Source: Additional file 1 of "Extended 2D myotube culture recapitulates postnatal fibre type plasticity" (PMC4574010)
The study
The authors isolate muscle satellite cells (myoblasts) from the longissimus dorsi (LD) muscle of 4 to 6 week old Large White-cross pigs, grow them on a dried Maxgel/rat collagen coating in flat (2D) culture, and switch them to differentiation medium so that they fuse into multinucleated myotubes. They compare two media: DM1 (with the serum substitute Ultroser G) and DM2 (with horse serum).

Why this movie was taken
It is one of five live recordings of myotubes at different ages and in different media. This one shows LD-derived myotubes in DM1 at day 4 of differentiation. There is no nerve supply, and no stimulation is described. It is a single-panel transmitted-light view; no fluorescent marker is described, so colours carry no label information. The printed clock runs from 00:00:15 to 00:00:25, apparently seconds, so about 10 s over 257 frames (about 0.04 s per frame). No scale bar is visible; magnification is not stated.

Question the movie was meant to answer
How do the myotubes behave over several seconds at this stage of culture, and does anything in the field change position or shape?

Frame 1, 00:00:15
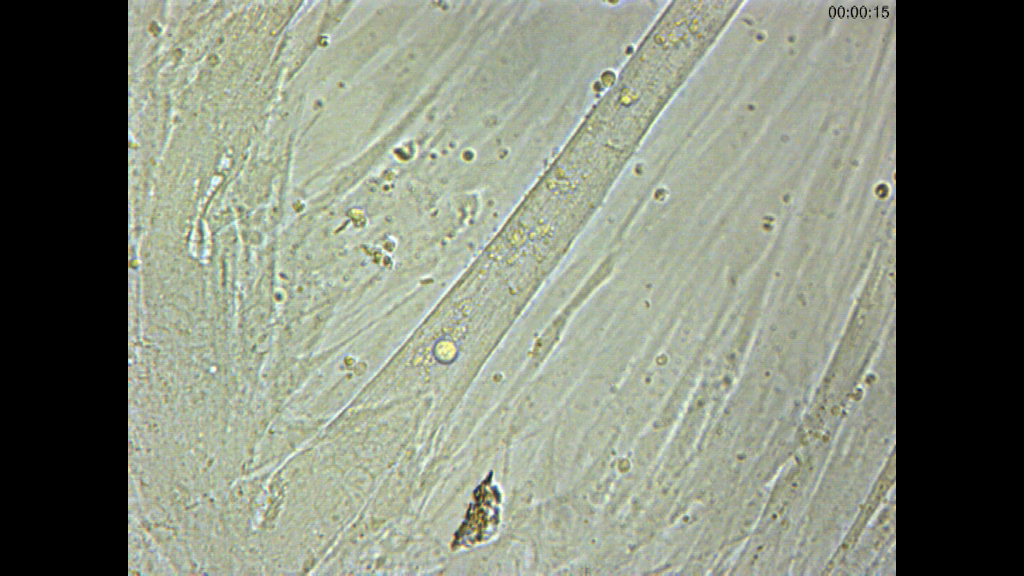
A large myotube dominates this culture: a single long muscle cell that, by day 4 in DM1, has been built by many satellite-cell-derived myoblasts leaving the cell cycle, aligning and fusing their membranes. It runs as a broad, smooth-edged cylinder and flares into thin processes at its lower end, where it probably grips the collagen coating and neighbouring cells. Slender, spindle-shaped cells lie roughly parallel to it; they may be unfused myoblasts, thinner myotubes or fibroblasts, which shape alone cannot separate. Clusters of refractile granules and one large round droplet or vacuole sit along the myotube; lipid is a plausible content, but nothing here identifies it. Neither nuclei nor cross-striations are clearly resolved, so sarcomere maturity cannot be judged.

In other cultured muscle, maturing myotubes can twitch without nerves: spontaneous depolarisation of the membrane activates its voltage sensors (DHPR), ryanodine receptors release calcium from the sarcoplasmic reticulum, and myosin pulls on actin until SERCA pumps the calcium back. The recording tests whether these pig myotubes have reached that stage. The myotube now looks intact, straight and anchored, with no blebbing or hypercontracted clumping. One frame cannot tell rest from contraction, but the granules and droplet give internal landmarks that would shift if it shortens.

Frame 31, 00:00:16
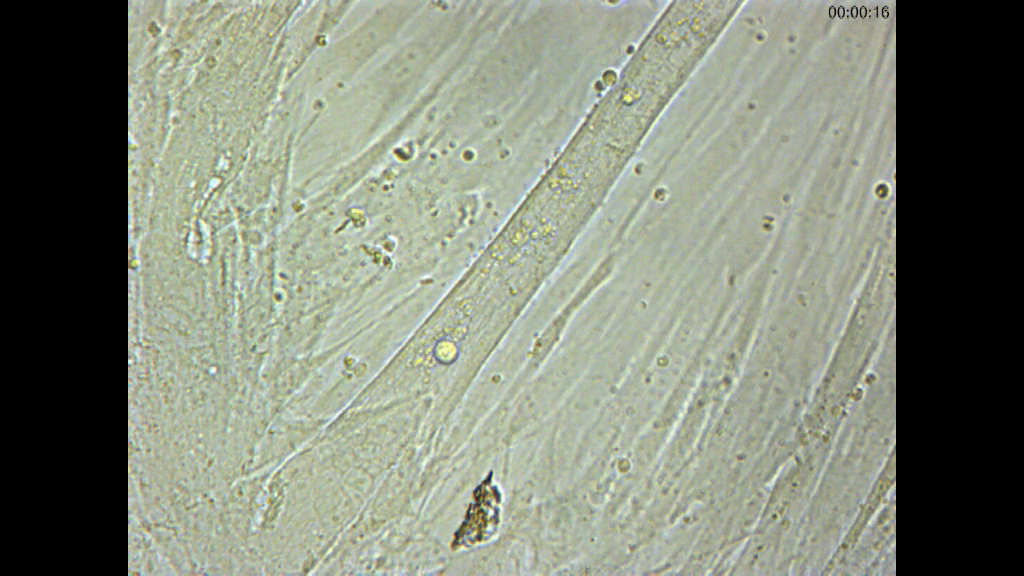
The large myotube is already beating. In 1.2 s its upper and middle granules slide away from the flared lower end and back about five times, roughly every 0.3 s, by about 3% of the cell's width. Stuck debris and thin cells stay still, so the stage is not moving. Below the droplet the cytoplasm moves the opposite way, so the stretch between lengthens by about 1% and narrows by about 2%, then shortens and thickens again. Most simply, this stretch contracts as the granules come back; segments on either side contracting and stretching it would look similar. Migration and growth are far too slow, whereas calcium release and cross-bridge cycling are fast enough, though calcium is not imaged.

A second contractile unit lies across the gap of thin cells: a broad, granular sheet, probably a flat myotube, carrying a bright-edged, pear-shaped fold. It starts drawn narrow, relaxes within about 0.2 s, then twitches once more late in the interval. The abrupt narrowing and slower return have the form of a contraction followed by relaxation.

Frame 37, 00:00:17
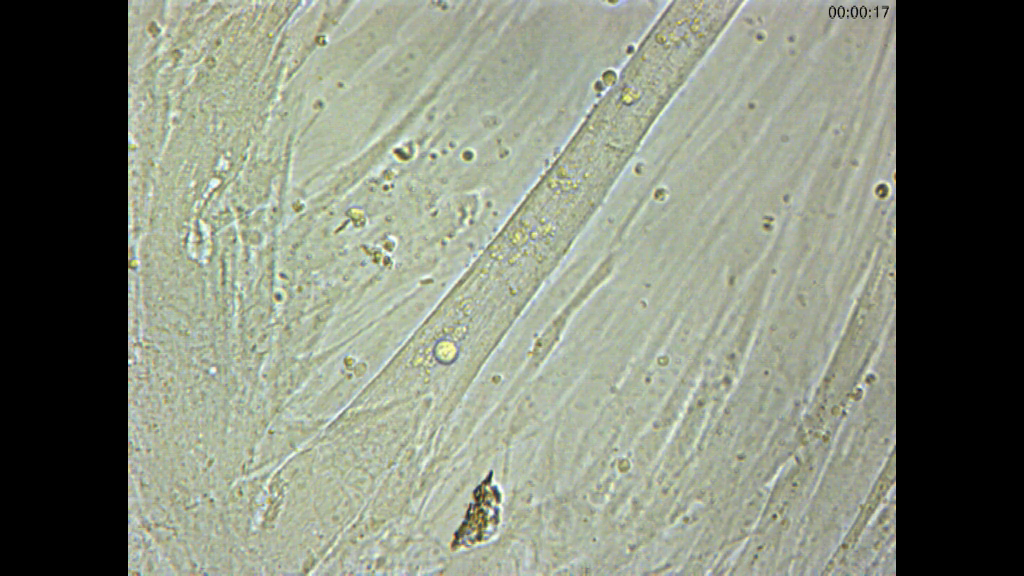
The myotube completes another beat within a quarter of a second. Its upper granules first slip back toward the flared lower end in two quick steps, as the middle stretch shortens and thickens, and by the close they have moved away again as that stretch lengthens. The cycle is as large as the earlier ones and does not settle into a rest. The droplet mainly rocks sideways, while debris stuck to the layer stays put.

Thickening as the granules return suggests that the return is the active phase and the outward slide is elastic re-extension, helped by titin, the cytoskeleton and adhesions once SERCA has lowered calcium. The opposite assignment, with neighbouring segments pulling this one long, remains possible because neither calcium nor force is imaged. The granular sheet across the gap keeps its pear-shaped fold broad, so the myotube beats here without a twitch from its neighbour.

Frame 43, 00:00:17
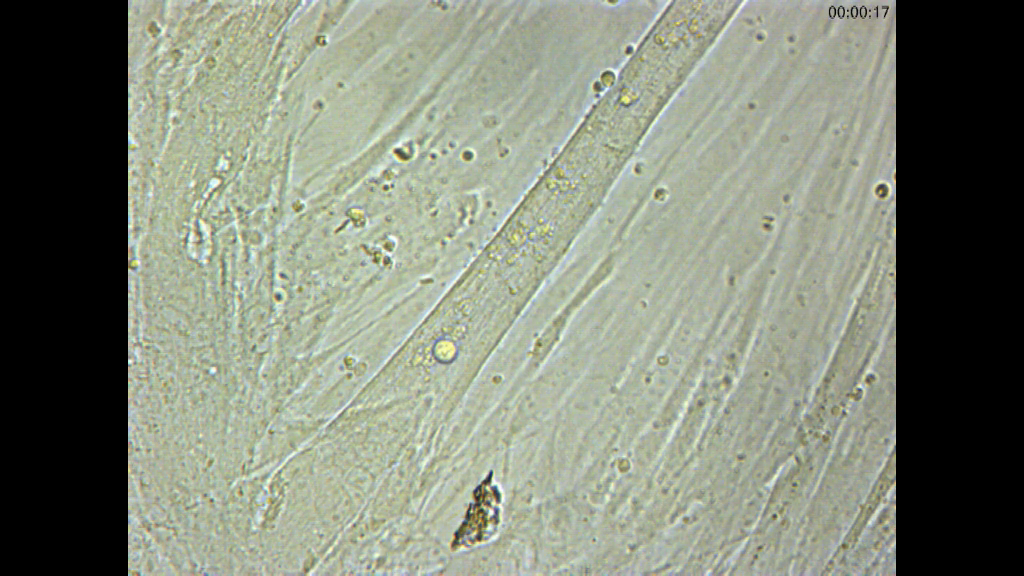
The myotube passes from its lengthened to its shortened state. Its upper and middle granules hold away from the flared lower end for about 0.1 s, ease back slightly, then slip fully toward that end at the close. The stretch between droplet and granules shortens, and the cell thickens slightly there. The round bodies on the cell surface move with the granules, so membrane and cytoplasm shift as one unit, which argues against organelle transport.

The step takes only one or two new camera images, so its true speed is not resolved. Local cross-bridge force after a brief calcium release fits the shortening with thickening; passive recoil as other segments let go cannot be excluded. The turn comes about 0.4 s after the previous shortening began, slightly longer than the usual beat, so the pacing is rhythmic but not clock-like. The granular sheet across the gap stays relaxed.

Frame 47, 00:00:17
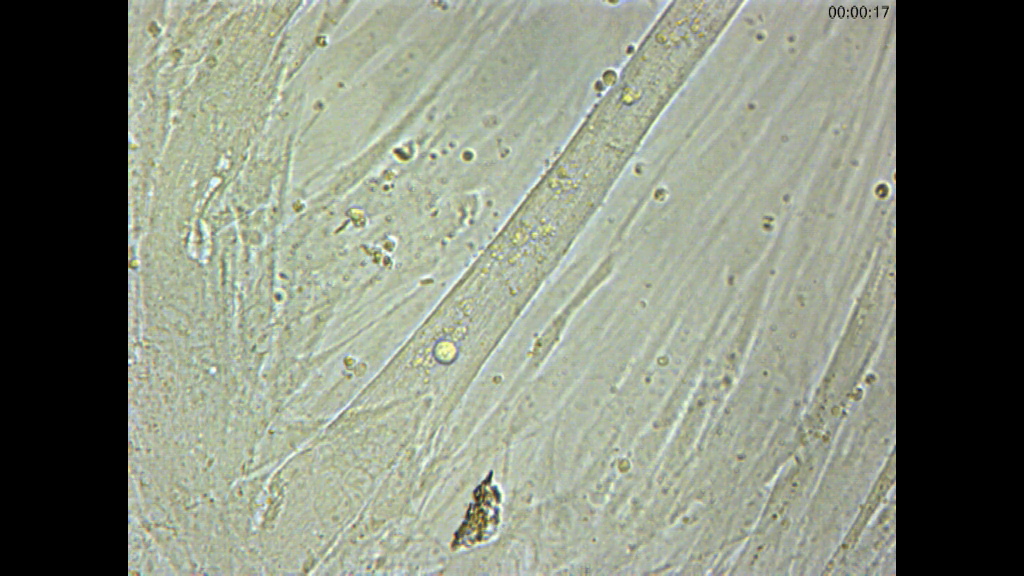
The myotube re-extends for its next beat. In about 0.16 s its upper granules and surface bodies move away from the flared lower end in two steps, covering the usual distance, while the cytoplasm below the droplet moves the other way. The middle stretch therefore lengthens and narrows again. If the preceding shortening was active, this is relaxation: calcium returns to the sarcoplasmic reticulum, cross-bridges detach and stretched elements re-extend the cell. Pull from segments on either side would give the same picture.

The cycle repeats at a similar size and spacing to those before it, so this is sustained rhythmic activity and not random flicker. At the very end the pear-shaped fold in the sheet across the gap starts to narrow, about a second after that sheet's last twitch began. The sheet therefore seems to be starting another contraction at a much slower pace than the myotube.

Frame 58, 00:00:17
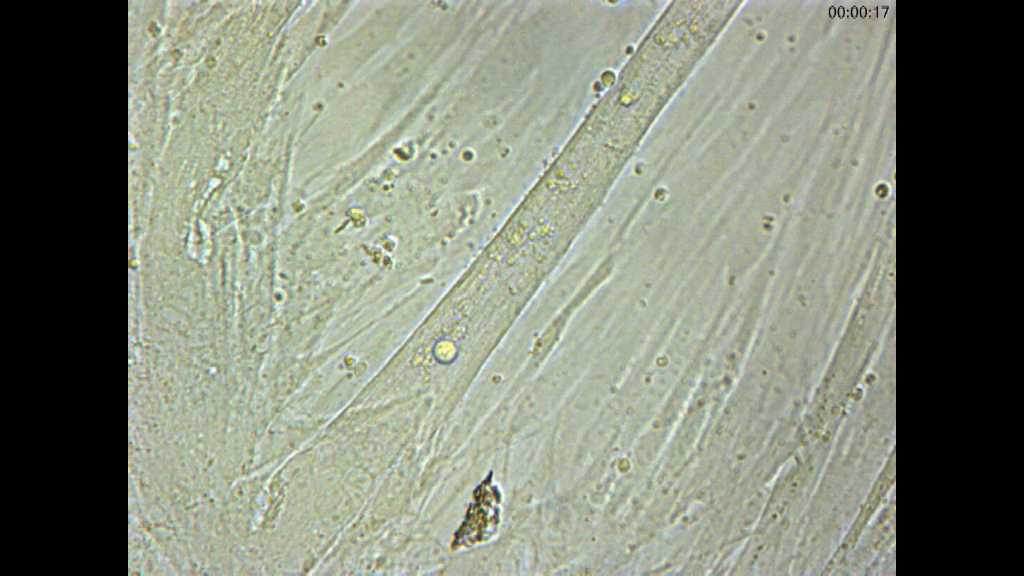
The myotube completes almost two beats in under half a second. Its granules and surface bodies slip back toward the flared lower end, slide out again, and return once more, with the middle stretch shortening and thickening on each return. Membrane and cytoplasm still move as one unit. Shortenings about a quarter of a second apart imply that any calcium transient must be cleared very quickly, or only partly, before the next; calcium itself is not imaged.

Meanwhile the granular sheet across the gap makes one full twitch. Its pear-shaped fold is drawn narrow, holds for about 0.1 s, then broadens again with a slowing return, as expected when cross-bridges detach and a stretched cell recoils. The myotube turns around more than once during this single event. Two units with different rates are easier to explain by separate pacemaking than by one force passing through the layer.

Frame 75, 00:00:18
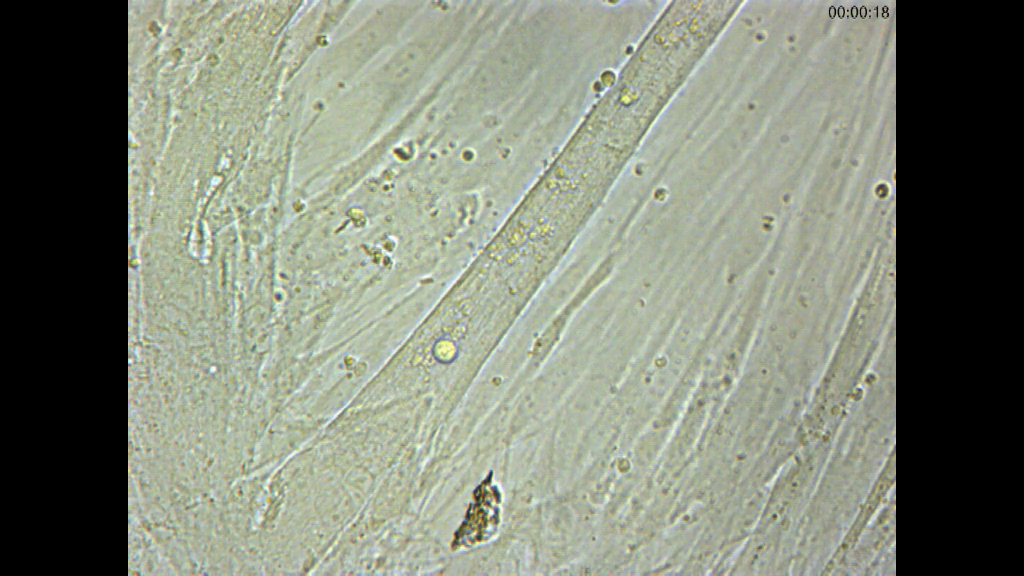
The myotube keeps beating for this two-thirds of a second and does not rest. Its granules slide away from the flared lower end and return in two full cycles, then make a third, weaker excursion of only about half the usual size. A weak beat could mean that relaxation was cut short by the next calcium release, or that the few camera images per beat missed its peak. In mouse myotubes without nerves, electrical activity above 1 Hz arises mainly from the interplay of sodium, calcium and calcium-activated potassium currents (PMC6190753). Such a membrane oscillator would suit this pace, but voltage is not recorded here.

At the close the granular sheet across the gap twitches again, pulling its pear-shaped fold narrow about a second after its previous event. The myotube is in its shortened phase at that moment, whereas at an earlier sheet twitch it was lengthening, so no fixed phase is evident.

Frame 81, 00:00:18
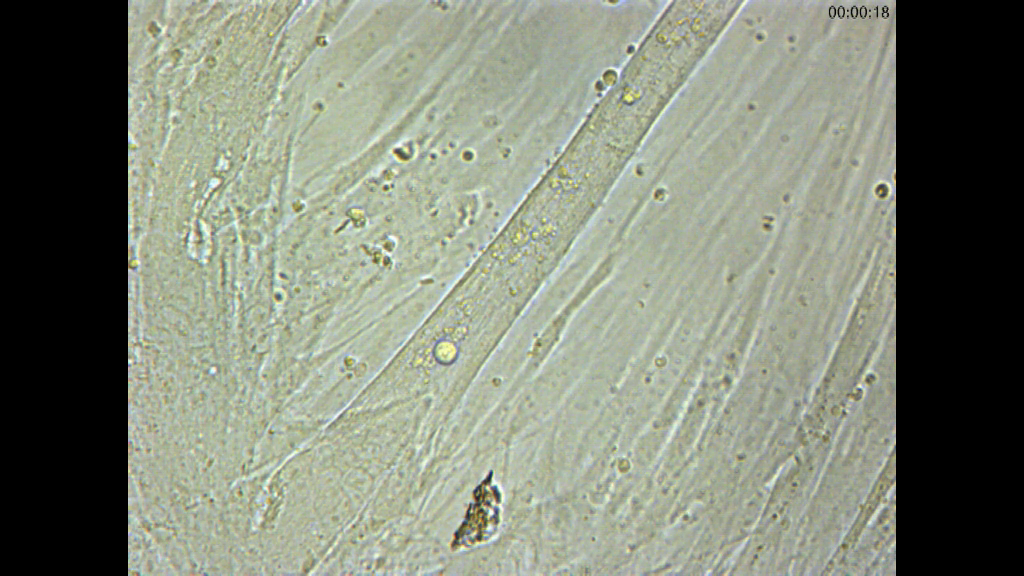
The myotube re-extends strongly after its weak beat. Its granules stay near the flared lower end for the first tenth of a second or so, move partly out, then slide fully away at the close. The middle stretch becomes as long and narrow as at any time so far. A larger re-extension would follow from more complete relaxation, or from a stronger pull by the segments on either side; the movie cannot tell these apart.

The granular sheet across the gap finishes its twitch in the same quarter-second. Its pear-shaped fold begins narrow, holds for about 0.1 s, then broadens as the sheet slides back to its resting place. The sheet moves as a broad unit and not only at the fold, which supports a contractile cell there over a local optical change. The two recoveries overlap, which could be chance between two repeating rhythms.

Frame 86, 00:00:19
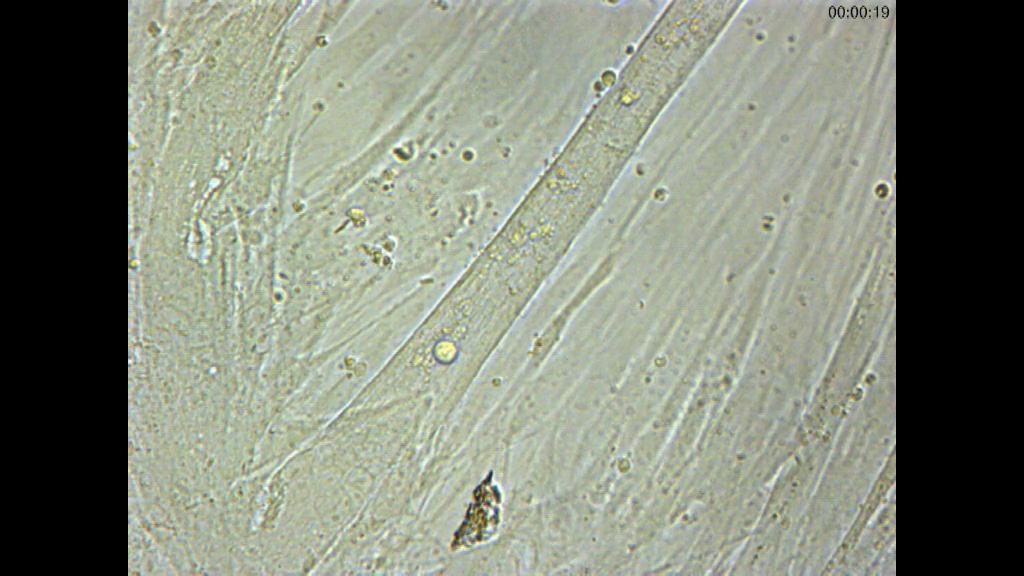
The myotube starts its next shortening almost at once. After about 0.1 s in the lengthened state, its granules and surface bodies slip back together toward the flared lower end, and the middle stretch shortens and thickens. This return stops clearly short of the usual position and then holds there, so beat size varies even when timing is fairly regular. Weaker calcium release, or fewer cross-bridges attached, could make a smaller contraction; neither is imaged. Passive recoil from a lesser pull by other segments would look alike. The camera delivers only about ten new images per second, so the abruptness is partly a sampling effect.

The granular sheet across the gap stays relaxed with its pear-shaped fold broad. The myotube's turn-around therefore needs no simultaneous pull from its neighbour.

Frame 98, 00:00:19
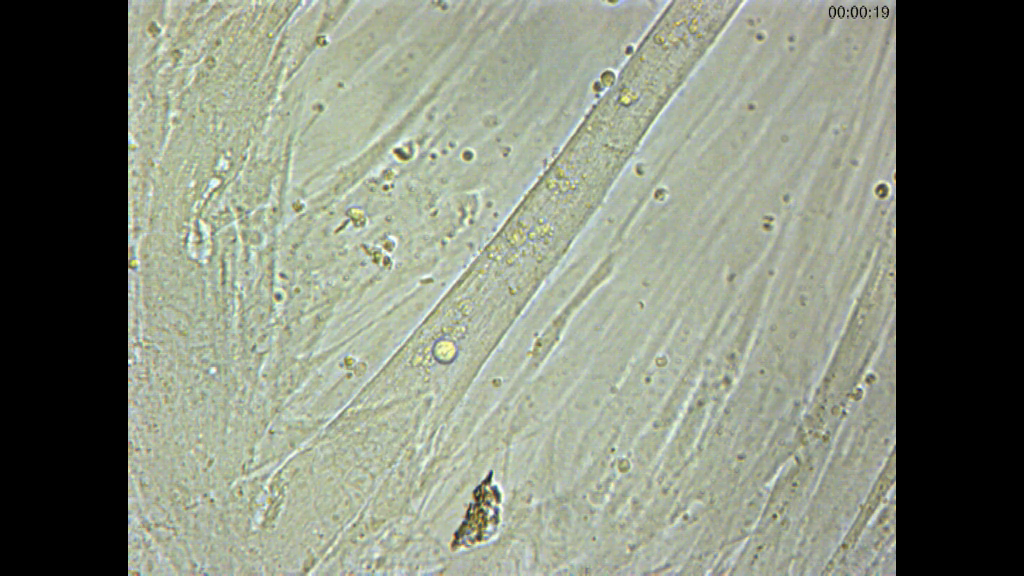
The myotube beats on, with two full cycles in about half a second. From its partly shortened position it lengthens, shortens strongly, lengthens again and has shortened once more by the close. The granules near the upper end and the surface bodies travel together each time, and the cytoplasm below the droplet moves the opposite way. The deeper shortenings restore the size lost in the previous incomplete beat, so that reduction was not fatigue or a lasting change in tension.

A quarter-second spacing leaves little time for full calcium re-uptake, so successive contractions may partly merge; testing that needs calcium imaging. The granular sheet across the gap remains still throughout, its pear-shaped fold broad. Two beats of the myotube without any answer from the sheet argue against force or excitation passing to it on every cycle.

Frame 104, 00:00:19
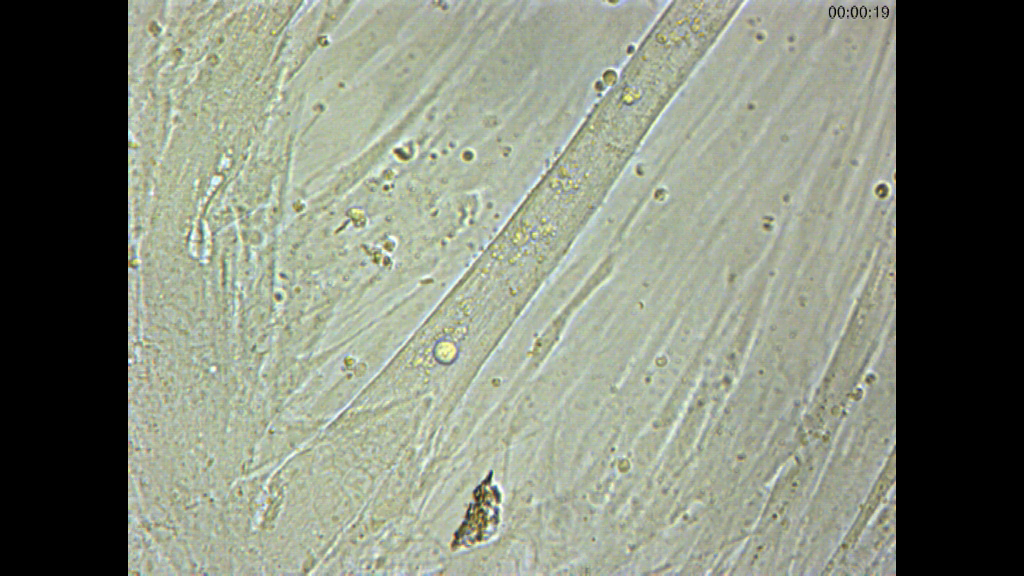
The myotube lengthens again as the granular sheet across the gap begins another twitch. Its upper granules slide away from the flared lower end in two steps and stay out to the close, about 0.2 s in all, which is within the range of earlier beats. The middle stretch grows longer and narrower, which fits relaxation after the preceding shortening, or stretching by segments on either side.

At the same camera image the sheet pulls its pear-shaped fold narrow, and it then tightens further. It does so about a second after its previous twitch. Shared timing could mean occasional electrical or mechanical coupling. In nerve-free rat muscle cultures, neighbouring myotubes were electrically interconnected from days 3 to 4, possibly by unfinished fusion (PMC5095645). Here the myotube has often moved while the sheet stayed still, and an earlier sheet twitch began in the shortened phase, so a single match can easily be chance.

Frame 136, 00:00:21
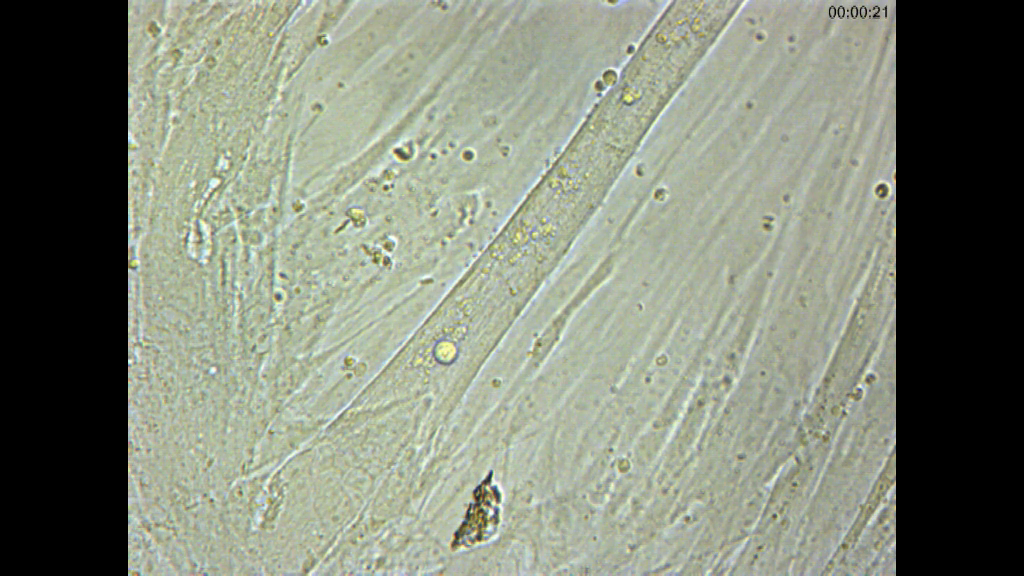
The myotube beats about five times in this 1.3 s, at the same pace as before. Its granules return toward the flared lower end, slide out and return again, roughly every 0.3 s, with somewhat smaller swings in the second half. The middle stretch shortens and thickens on each return. Regular cycling with variable size suits a membrane or calcium oscillator driving weak contractions that are not all equal, though neither signal is imaged.

The granular sheet across the gap relaxes at the start, its pear-shaped fold broadening. It stays quiet while the myotube beats several times, then makes one complete twitch near the close, just over a second after the last. The fast myotube and slow sheet thus keep different rates, about four beats to one twitch here. That sheet twitch again starts as the myotube lengthens, so weak coupling stays possible, but the extra myotube beats without a sheet response favour separate pacemakers.

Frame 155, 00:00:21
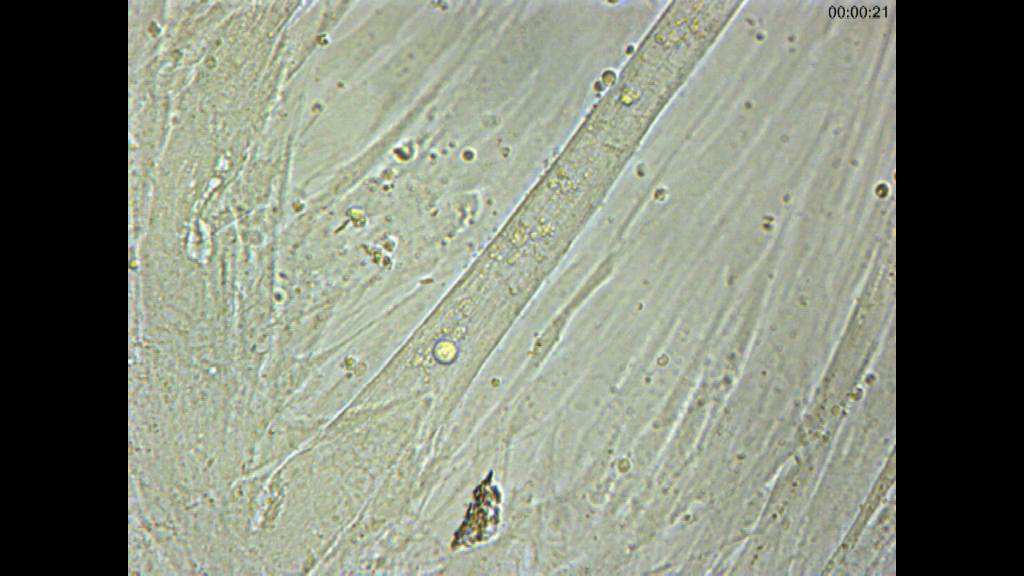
The myotube goes on beating through this three quarters of a second, with two full cycles between the lengthened start and a half-lengthened end. Its granules return gradually toward the flared lower end, slide out and back twice, and are moving out again at the close. The first return is drawn out over about 0.2 s, while the others take one or two camera images. The speed of shortening therefore seems to vary, although sparse imaging limits how far that can be trusted.

The granular sheet across the gap does not twitch, and its pear-shaped fold stays broad. That one-sided silence is what two separately paced cells would show. It also shows that the sheet's slow rhythm is not simply triggered by each myotube beat. The smooth edges and steady attachment of the myotube give no sign of contracture despite continuous activity.

